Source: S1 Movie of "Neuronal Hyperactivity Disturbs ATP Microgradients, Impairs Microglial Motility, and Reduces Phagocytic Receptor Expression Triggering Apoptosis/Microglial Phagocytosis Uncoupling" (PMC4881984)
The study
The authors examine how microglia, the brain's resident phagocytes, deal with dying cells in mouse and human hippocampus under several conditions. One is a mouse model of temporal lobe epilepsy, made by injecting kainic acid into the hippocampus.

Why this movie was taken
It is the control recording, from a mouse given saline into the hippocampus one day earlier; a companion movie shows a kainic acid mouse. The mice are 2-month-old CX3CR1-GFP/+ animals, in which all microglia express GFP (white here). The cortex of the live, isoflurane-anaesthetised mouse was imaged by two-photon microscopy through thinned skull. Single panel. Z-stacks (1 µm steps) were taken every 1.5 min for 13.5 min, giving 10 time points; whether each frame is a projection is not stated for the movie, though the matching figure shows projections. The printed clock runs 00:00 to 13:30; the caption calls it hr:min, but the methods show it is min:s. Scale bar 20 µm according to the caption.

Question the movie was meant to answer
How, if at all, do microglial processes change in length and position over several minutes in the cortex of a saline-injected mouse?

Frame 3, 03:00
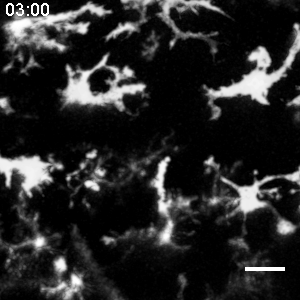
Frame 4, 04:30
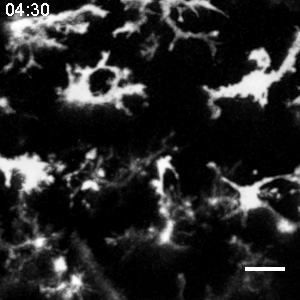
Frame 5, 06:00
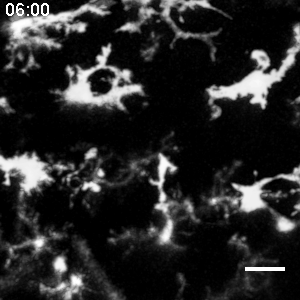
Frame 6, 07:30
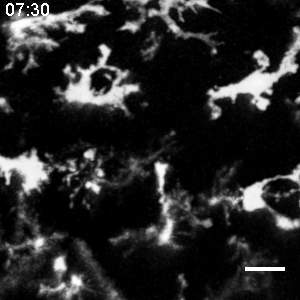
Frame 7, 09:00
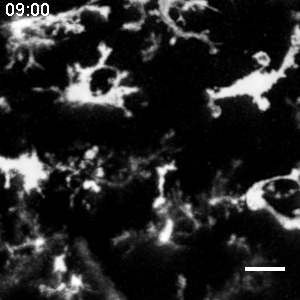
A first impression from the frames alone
One microglion loses its outer processes and becomes a smooth soma with two thick arms framing a dark oval, while its soma shifts. Seen: from 03:00 to 07:30 the cell loses its long upper process, the stub under the soma and its fine spurs. It then keeps a smooth outer edge and two thick arms around a dark oval to 13:30. My notes measured a soma shift of 3-4 µm toward the oval, against about 1 µm or less in three other somata. Known: baseline surveillance moves tips around near-stationary somata without lasting net loss on one side. Inference: this could be a fast, one-sided polarisation, such as wrapping a neuronal soma or vessel, the start of soma migration, or a local response to injury or light. Loss of the upper process may partly be a depth change, but stepwise shortening and a lasting smooth edge favour real remodelling.

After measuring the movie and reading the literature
A resting-condition microglion folds up and shifts sideways
In a control mouse, one brain immune cell out of seven bright structures followed lost most of the branches on one side within minutes while its body slid about 3 micrometres the other way; what triggered it, and whether some branches simply left the imaged depth, cannot be told from the movie.

Limits first: this is one cell in one saline movie, cut by the image edge. The raw z-planes that would settle whether branches left the imaged depth are not available, and neither vessels nor neurons are labelled.

What is seen is clear. At 00:00 the cell is branched, with an upper-left process, a stub under the soma, fine spurs, and two arms around a dark oval. By 09:00 the outer side is smooth and stays so to 13:30. Outer area halves (683 to 321 px). The soma centroid ends 3.5 µm from its start; six other structures in this movie end at 0.3-1.7 µm and seven cells in the kainic acid movie at 0.06-0.8 µm. When the same two-edge test is run on all 14, opposite edges move together by at least 2 µm at all three thresholds in one, this cell. A dim network beside it moves no more than 0.12 µm, so drift is excluded.

Some measurements pull the other way. About 15 µm of the upper process disappears in one interval across a dim gap. Signal in the cell box falls from 327 to 273, the bright soma core grows and then shrinks, and the neighbouring network gets slightly sharper. A small depth change may therefore add to the branch loss. Another window, without a tracked soma, changes just as much. The arms and oval were there from the start, so new wrapping of a neuron is not shown.

The best reading, inferred, is real one-sided retraction with a short re-positioning or start of migration. The continuous stump shortens over several frames at about 1.9 µm/min, near the paper's mean retraction. The field looks reactive: coarse cells and higher turnover than the other movie, unlike finely branched saline cortex in S2 Fig. Fresh skull thinning, light, a vessel or a perivascular macrophage identity could be behind it; none was tested.

The paper does not report it. It plots mean length changes of chosen processes, and its Fig 7E control is a left-shifted crop without this soma; only the lost tip appears, as a cyan cross.

The nearest paper opened, PMC13476746, shows migrating microglia retracting other processes while forming a leading one in the first hours after a laser lesion, at a mean 3.1 µm/h. What is left as new is one example at minute resolution, without a deliberate lesion at the imaged site. That is a new case of a known kind.

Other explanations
1. Depth change as main cause of the branch loss: about 20%; as a minor contributor it is likely. For: one-step loss of about 15 µm, cell signal 327 to 273, soma core size varies, neighbour slightly sharper. Against: neighbour keeps position and brightness, target edges do not blur, both soma edges translate. A tilted soma moving in z could still mimic part of the shift. Deciding test, raw z-planes, not available.
2. Ordinary surveillance plus a small soma wobble: about 15%. For: paper's mean retraction about 1.7 µm/min (Fig 7G); an equal change index elsewhere. Against: shift is twice the next largest in the movie; no recovery by 13:30.
3. Tissue drift or registration error: under 3%, excluded by the fixed network.
Identity and trigger, compatible with the best explanation and not tested: perivascular or border macrophage, or a cell on a vessel (about 20%; GFP does not separate them); light or skull-thinning damage (plausible; no burn spot seen; acute drilling in Methods). New wrapping of a neuron: not shown, as the oval is there from frame 1.

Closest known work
Nearest: PMC13476746 (opened, passages read). In vivo two-photon, CX3CR1-GFP/+ cortex: after a laser lesion migrating microglia form a leading process while retracting the others in the first hours; mean 3.1 µm/h; 3-6 h sampling. Same: one-sided retraction with soma movement. Left as new: one cell seen at 1.5 min steps, no deliberate lesion at the imaged site, 3.5 µm in 13.5 min, two arms kept. The speeds are not directly comparable: hours-averaged against one short bout.
PMC12782555 (passages read): reactive microglia in prion slices move somata and envelop neurons, 5 min sampling; differs by disease and slices.
PMC13365027 (passages read): mobile microglia in aged slices, absent in young ones.
PMC8341987 (passages read): adult cortex, most microglia stay within about 10 µm from day to day.
PMC8421455 (passages read): capillary-associated microglia; cites 5-8% migrating daily.
PMC6513965 (passages read): isoflurane and photodamage; laser on a soma collapses its processes.
PMC4916329 (passages read): wrapping of axons without soma migration.
PMC3930079 (Roth 2014): not available, recalled lead only.

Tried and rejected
Whole-field phase correlation (locked by static bar and clock) and the 'far bottom' landmark (bar inside) discarded. Registration of the wisps failed (correlation 0.41) and of the clump below is weak, as it changes shape by up to about 1 µm. Opened-mask centroid at radius 3 mixed in other pieces for some cells. Change index does not single out the cell. Arm widths noisy, unused. Two control starting points merged. Last search refused by the limit.

